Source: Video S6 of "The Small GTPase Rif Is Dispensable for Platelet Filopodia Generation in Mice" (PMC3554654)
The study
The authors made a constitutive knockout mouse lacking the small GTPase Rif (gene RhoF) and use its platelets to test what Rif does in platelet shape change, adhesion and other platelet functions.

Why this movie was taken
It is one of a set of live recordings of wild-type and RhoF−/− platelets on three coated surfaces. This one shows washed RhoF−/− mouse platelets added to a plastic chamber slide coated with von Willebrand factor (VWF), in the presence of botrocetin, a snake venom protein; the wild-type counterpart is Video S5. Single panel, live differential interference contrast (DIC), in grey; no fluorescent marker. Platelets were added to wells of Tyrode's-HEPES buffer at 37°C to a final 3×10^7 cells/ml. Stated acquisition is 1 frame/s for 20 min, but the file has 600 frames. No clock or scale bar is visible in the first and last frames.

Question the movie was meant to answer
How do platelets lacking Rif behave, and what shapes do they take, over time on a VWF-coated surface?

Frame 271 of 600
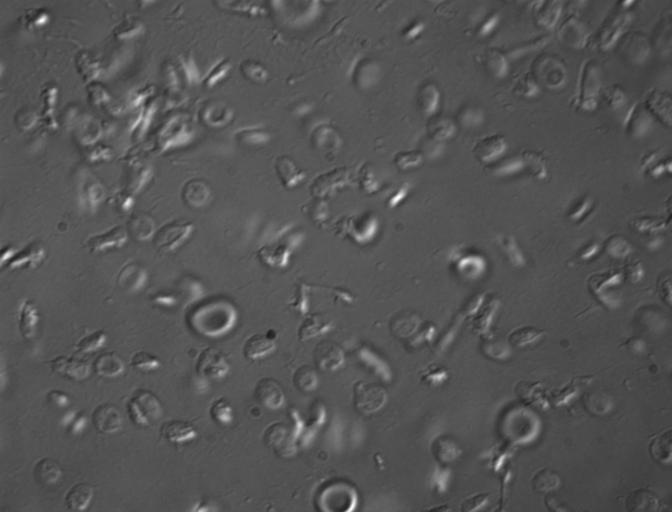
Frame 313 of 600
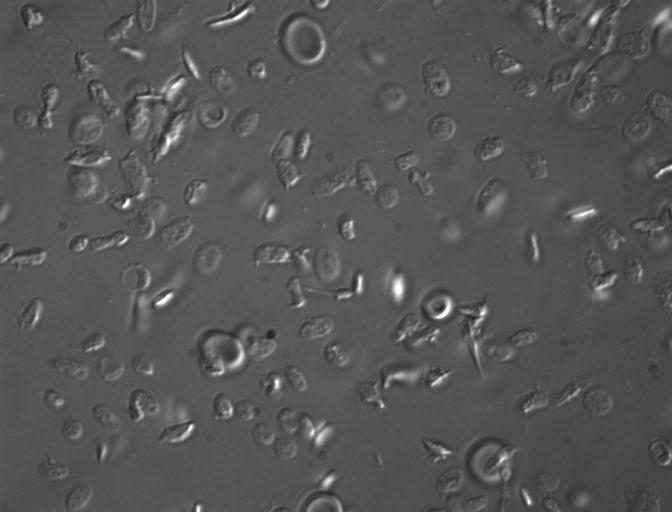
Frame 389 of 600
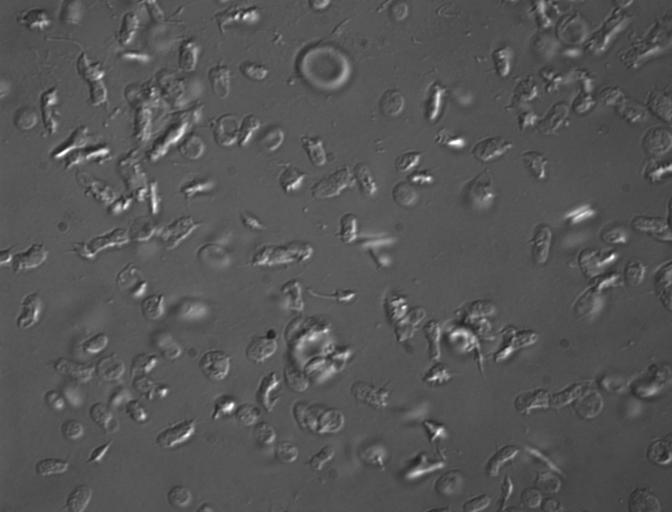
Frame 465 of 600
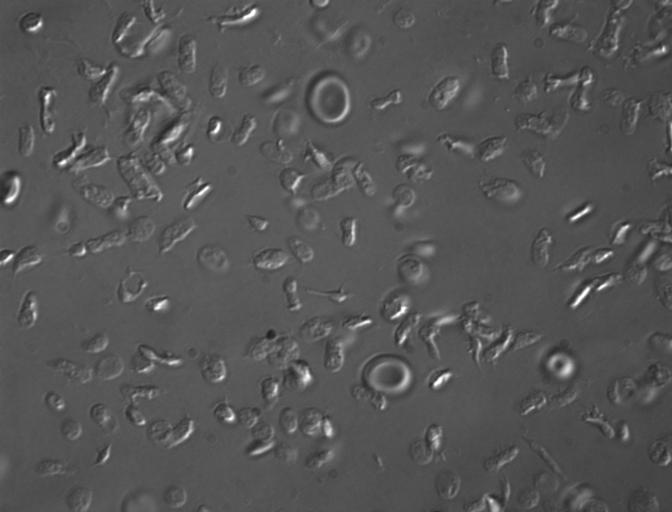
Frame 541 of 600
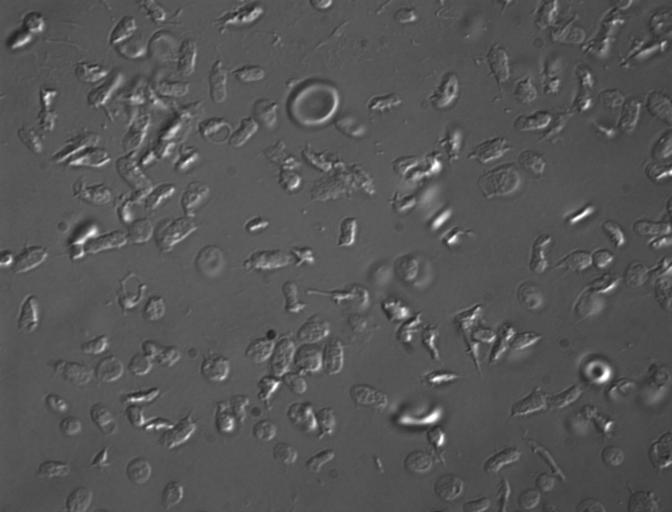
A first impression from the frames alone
One platelet becomes a clear ring with its dense material pushed to one side, then a knobbed open ring. In the frames, a round cell about the size of its neighbours shows a thin smooth rim around a clear area with a crescent of denser material on one side (274-342). It looks curled or folded at 376-393. From 428 onward it is an open ring with knobs and a small spike, at nearly the same place. Granular discs turned face-on in this movie do not look hollow like this. From established knowledge, procoagulant platelets can balloon into a clear blister beside a condensed body, and the marginal microtubule coil can hold a ring shape. My inference is that this is ballooning and later collapse, an emptied or cupped platelet held open by its coil, or very local thin spreading. A small damaged red cell is also possible. The notes mention the ring without explaining its origin.

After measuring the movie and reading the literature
Two platelets arrived already hollow, like signet rings
Two mouse platelets in this movie reached the surface already shaped like signet rings, with a clear gap and the solid material on one side, and later grew knobs and spikes; neither was seen to swell into a balloon on the surface.

The decisive test cannot be run: the movie has no tubulin, membrane, CD41 or annexin V label and no z-stack. What follows concerns shape only, in two clearly followed cells.

Platelets are normally granular discs. The first reader saw one Rif-null platelet on VWF that seemed to become a clear ring, and suggested ballooning followed by collapse. The object is real, but it was not seen to become hollow. It drifts in at 247-250 and shows a ring with a crescent by 251-255, its first sharp frames. It tumbles, is blurred on edge at 263-270, then returns in the same form. It looks like an arc at 373-377; its rim then gathers into knobs and spikes and the hollow narrows.

A second platelet in the movie is also hollow as it comes into focus at 482-485 and grows knobs and spikes by 532. So 2 of 2 cells followed from arrival were hollow already. A third ring is uncertain.

The measurements are mixed. In the first cell 6 of 10 lumen readings lie in the background range (0.48-2.16), 3 of 10 lie in the range of ordinary discs (3.61-11.01), and one is between. In the second cell 2 of 3 valid readings overlap the disc range, and the third location gave 3.06 and 8.07. A sampling disc touching the inner rim could explain high readings, but that was not tested. Only the second cell is sharp on edge: at 556-564 it shows a flat body, a gap and a bead. Automatic outlines failed because of halos and did not show flattening.

One wild-type cell on fibrinogen looks similar in all 12 frames viewed, though its arrival was not examined. This suggests that neither Rif loss nor VWF is needed, on a single cell. No clear case was found in the other four movies, but the search was sparse, and genotypes cannot be compared.

The best reading is that these two platelets were hollow before landing and then activated. A hole, a flat sac and a dilated canalicular space remain open; so does ballooning earlier, in suspension, or damage during washing. Ballooning at the surface is unlikely. A red cell is unlikely but not excluded by a marker.

The source paper does not mention such cells, and neither its adhesion figure nor its EM figure shows one. The nearest opened papers describe ballooning on collagen and giant canalicular dilatation in MYH9-mutant platelets. What is left as new is modest: a live record of two ring-like platelets, cause unknown.

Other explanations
1. Ballooning on the surface, then collapse: for, clear compartment beside a dense body; against, hollow at first sharp view in 2 of 2 cells and no swelling seen. 0.07. Ballooning earlier, in suspension, is not excluded and is inside the 0.75. 
2. Small or damaged red cell: for, red-cell rings of similar size occur in this movie and no CD41 label exists; against, by eye those are brighter, and these two cells grow knobs and spikes. Contrast was not measured. 0.05. 
3. Two overlapping cells: against, the first cell's parts arrive and tumble together. 0.02. 
4. Tilted or cupped normal disc, or focus: for, 4 of 10 texture readings in the first cell and 3 of 3 in the second exceed background; against, the ring persists in focus beside granular discs. 0.07. 
5. Local thin spreading: against, hollow at arrival. 0.01.

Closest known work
Nearest opened: PMC6012506 (passages), mouse and human platelets ballooning on collagen. Same: clear swollen compartment. Differs: stimulus-driven at a collagen surface, while these two were hollow at arrival. 
PMC9676191 (passages): giant dilatations of the open canalicular system by EM in an MYH9-mutant patient. Same: large clear space in a platelet. Differs: mutant, fixed cells. 
Abstract openings only: PMC5459805, synchronised ballooning in human aggregates; PMC7614665, preplatelet maturation; PMC6678703, tubulin and disc shape. 
What is left as new: a live record of two ring-like platelets hollow at arrival and then activating. Searches for ring, doughnut, perforated, toroidal and vacuolated platelets gave no direct match but cover only titles and abstracts of open papers.

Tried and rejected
DIC integration gave streaks and no shear angle. Automatic outlines failed through halos and did not show flattening. Texture samples for the second cell at 500-508 and its line profiles at 500 missed the cell and are not used. The detector found the target at 12 sampled frames, but most hits were gaps or red cells, so no frequency is claimed. The S5 candidate was granular. My earlier wording that these are a minority of normal platelets, and that flatness was shown in general, was wider than 2 cells and is withdrawn.

